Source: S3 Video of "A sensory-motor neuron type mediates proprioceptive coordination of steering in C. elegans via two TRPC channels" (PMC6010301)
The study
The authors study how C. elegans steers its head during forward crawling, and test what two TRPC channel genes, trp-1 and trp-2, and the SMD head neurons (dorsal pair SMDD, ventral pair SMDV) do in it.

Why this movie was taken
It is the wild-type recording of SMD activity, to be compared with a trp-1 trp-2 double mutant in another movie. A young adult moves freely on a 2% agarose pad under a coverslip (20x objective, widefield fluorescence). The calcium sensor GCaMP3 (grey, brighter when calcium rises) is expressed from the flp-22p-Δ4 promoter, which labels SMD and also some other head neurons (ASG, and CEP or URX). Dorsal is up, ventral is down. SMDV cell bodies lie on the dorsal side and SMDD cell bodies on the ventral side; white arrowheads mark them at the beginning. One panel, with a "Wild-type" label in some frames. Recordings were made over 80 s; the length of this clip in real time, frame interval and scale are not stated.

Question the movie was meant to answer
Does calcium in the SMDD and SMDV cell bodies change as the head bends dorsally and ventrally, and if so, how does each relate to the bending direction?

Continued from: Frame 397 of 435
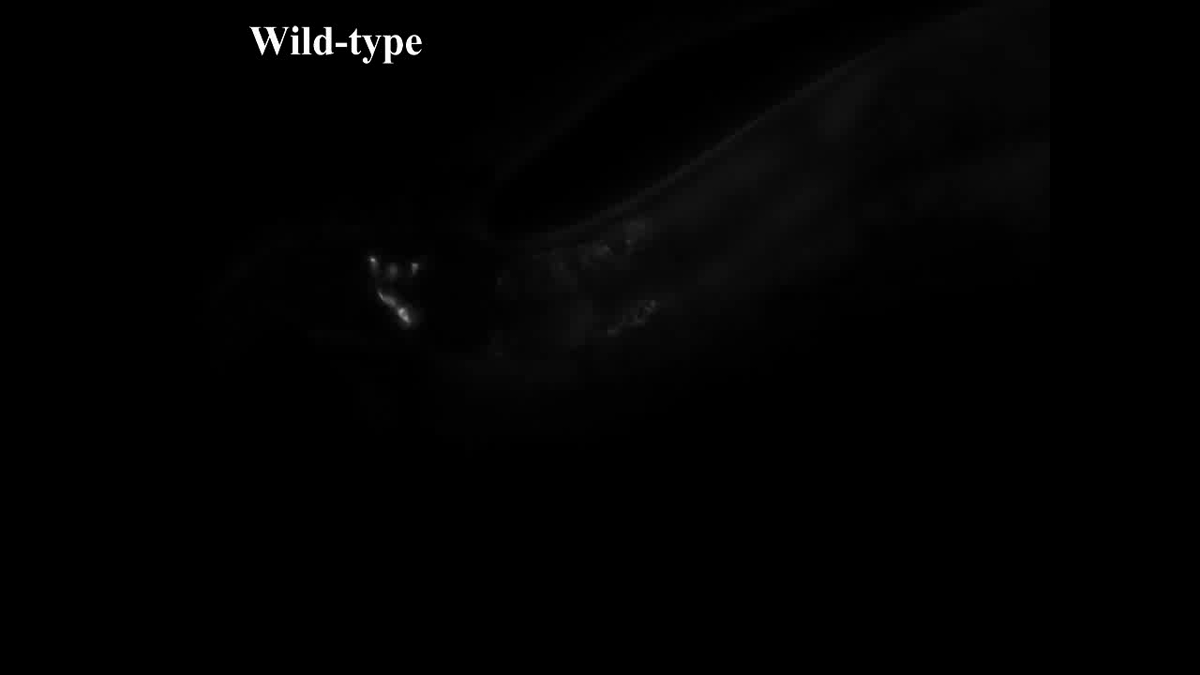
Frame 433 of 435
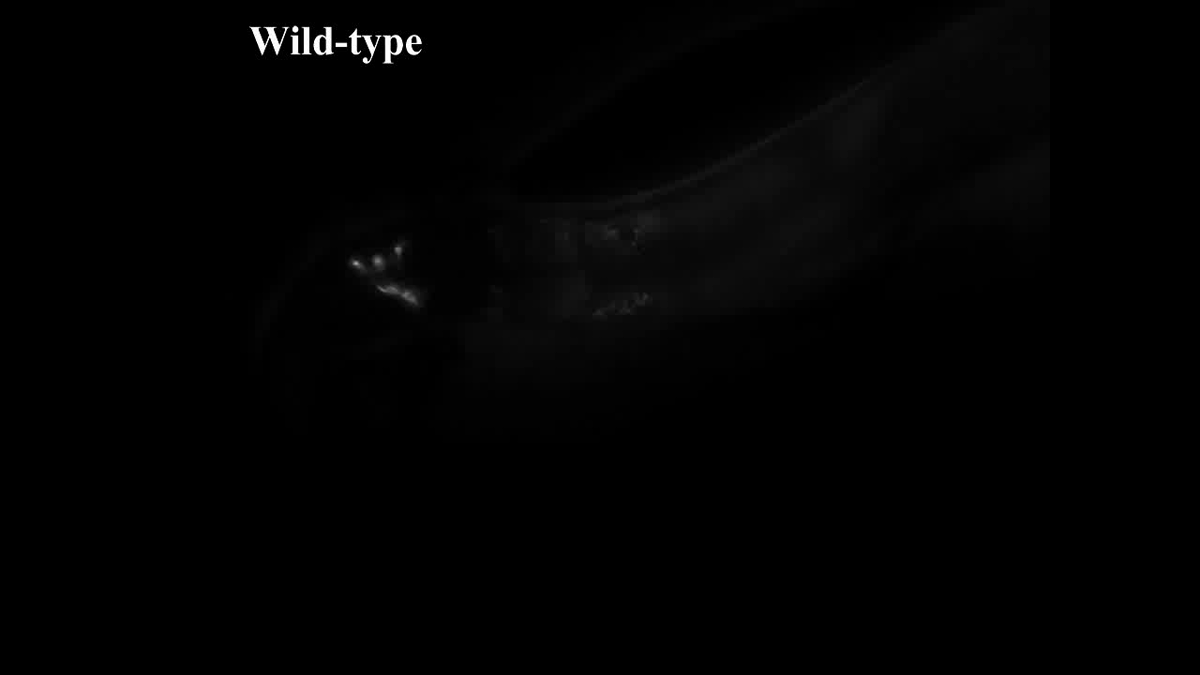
The worm reverses its head bend from dorsal to ventral with little forward travel, probably as ventral head muscle takes over from dorsal. The ventral group rotates steadily toward the body axis, the dorsal row tilts so its anterior end points ventrally, and the faint head outline curves ventrally, while the neck behind still carries the dorsal concavity.

SMDV regains GCaMP3 signal as this rotation gets under way, by about two thirds, growing from a faint smudge into a compact, round soma about as bright as its neighbours. SMDD dims by about a quarter over the same swing and loses its ring-like look. The neighbours brighten by only about a fifth, so a general focus gain is unlikely to explain SMDV, although tilt may contribute to the SMDD change.

This repeats the reciprocal change of the previous ventral swing. SMDV has now risen with ventral and fallen with dorsal swings repeatedly, and SMDD has done the reverse, with its level varying between cycles. Each neuron thus tends to be active around shortening of its target muscle, which agrees with other recordings [PMC4854516]. This correlation cannot separate motor drive from feedback, or show whether TRP-1 and TRP-2 carry the calcium.

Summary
The worm steers by alternately shortening dorsal and ventral head muscle while it crawls, and calcium in the two SMD classes changes reciprocally with these swings. From other work, SMDD contacts dorsal muscle and SMDV ventral muscle [PMC4854516]. Real time is not stated, so times are frame numbers.

The worm began in a ventral bend with SMDV bright and SMDD low (frames 1–85). As the head straightened and swung dorsally, SMDV fell to a diffuse spot by 130, and SMDD rose by about 70% from its low (frames 75–92) to the dorsal peak (about 180). In the second ventral swing (about 199–250), SMDV nearly doubled while SMDD lost about a third. From about 250, with the head still pointing ventrally, SMDV fell again and SMDD rose to nearly twice its low by 361, during the second dorsal bend. SMDD then declined from about 376 and SMDV recovered from about 386 into the last ventral swing (397–433). Meanwhile the trunk took up earlier head bends, as expected for a wave travelling backward. The likely arrangement is that each SMD is active around the shortening of its target muscle.

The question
Yes for this worm. SMDV calcium is higher in ventral bends and lower in dorsal ones, and SMDD the reverse. Against its posterior neighbour, SMDV is about 1.5 times as bright in all three ventral phases and about 0.8 to 0.95 times in both dorsal ones. SMDD rises and falls in both cycles, also when summed over the soma and its blur. Other recordings report the same pairing [PMC4854516]. The neighbours lost about half their signal early on, from bleaching, focus or their own activity, so absolute levels across the movie are unsafe. SMDD is poorly resolved before about frame 100. One worm cannot separate motor drive from feedback or show any TRPC role. In the companion trp-1 trp-2 movie, the SMDD region does not visibly brighten in dorsal bends, which fits a TRPC contribution but is again one worm.

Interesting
1. The switch from SMDV to SMDD in the second cycle began at about 242–250, before the head visibly swung dorsally (about 280), and SMDD fell from about 376, before the dorsal peak (about 388). This could be a motor command running ahead of movement, or a response to changing curvature. Confidence is moderate for the order in this cycle, but low as a rule, because in the first dorsal bend SMDD fell only after unwinding began. Ratiometric imaging over many cycles would measure the phase; silencing SMDD during its early rise should delay the dorsal swing if it drives it.

2. SMDD rose higher in the second dorsal bend than in the first, although the second was somewhat shallower. The second rise also lasted longer, so SMDD may integrate the duration of bending or shift with behavioural state. Confidence is low, because soma tilt and focus differ. Holding the head at set angles for different times, with synaptic transmission blocked, would test this.

3. SMDV was brighter in the first ventral bend (34) than in the second (235), but its ratio to the posterior neighbour was nearly the same. The difference is therefore probably shared bleaching, focus or activity of the labelled neighbours, and not evidence of a larger SMDV response. Confidence is moderate, because the neighbour is not a proven inert reference. A calcium-insensitive marker in the same cells would settle it.

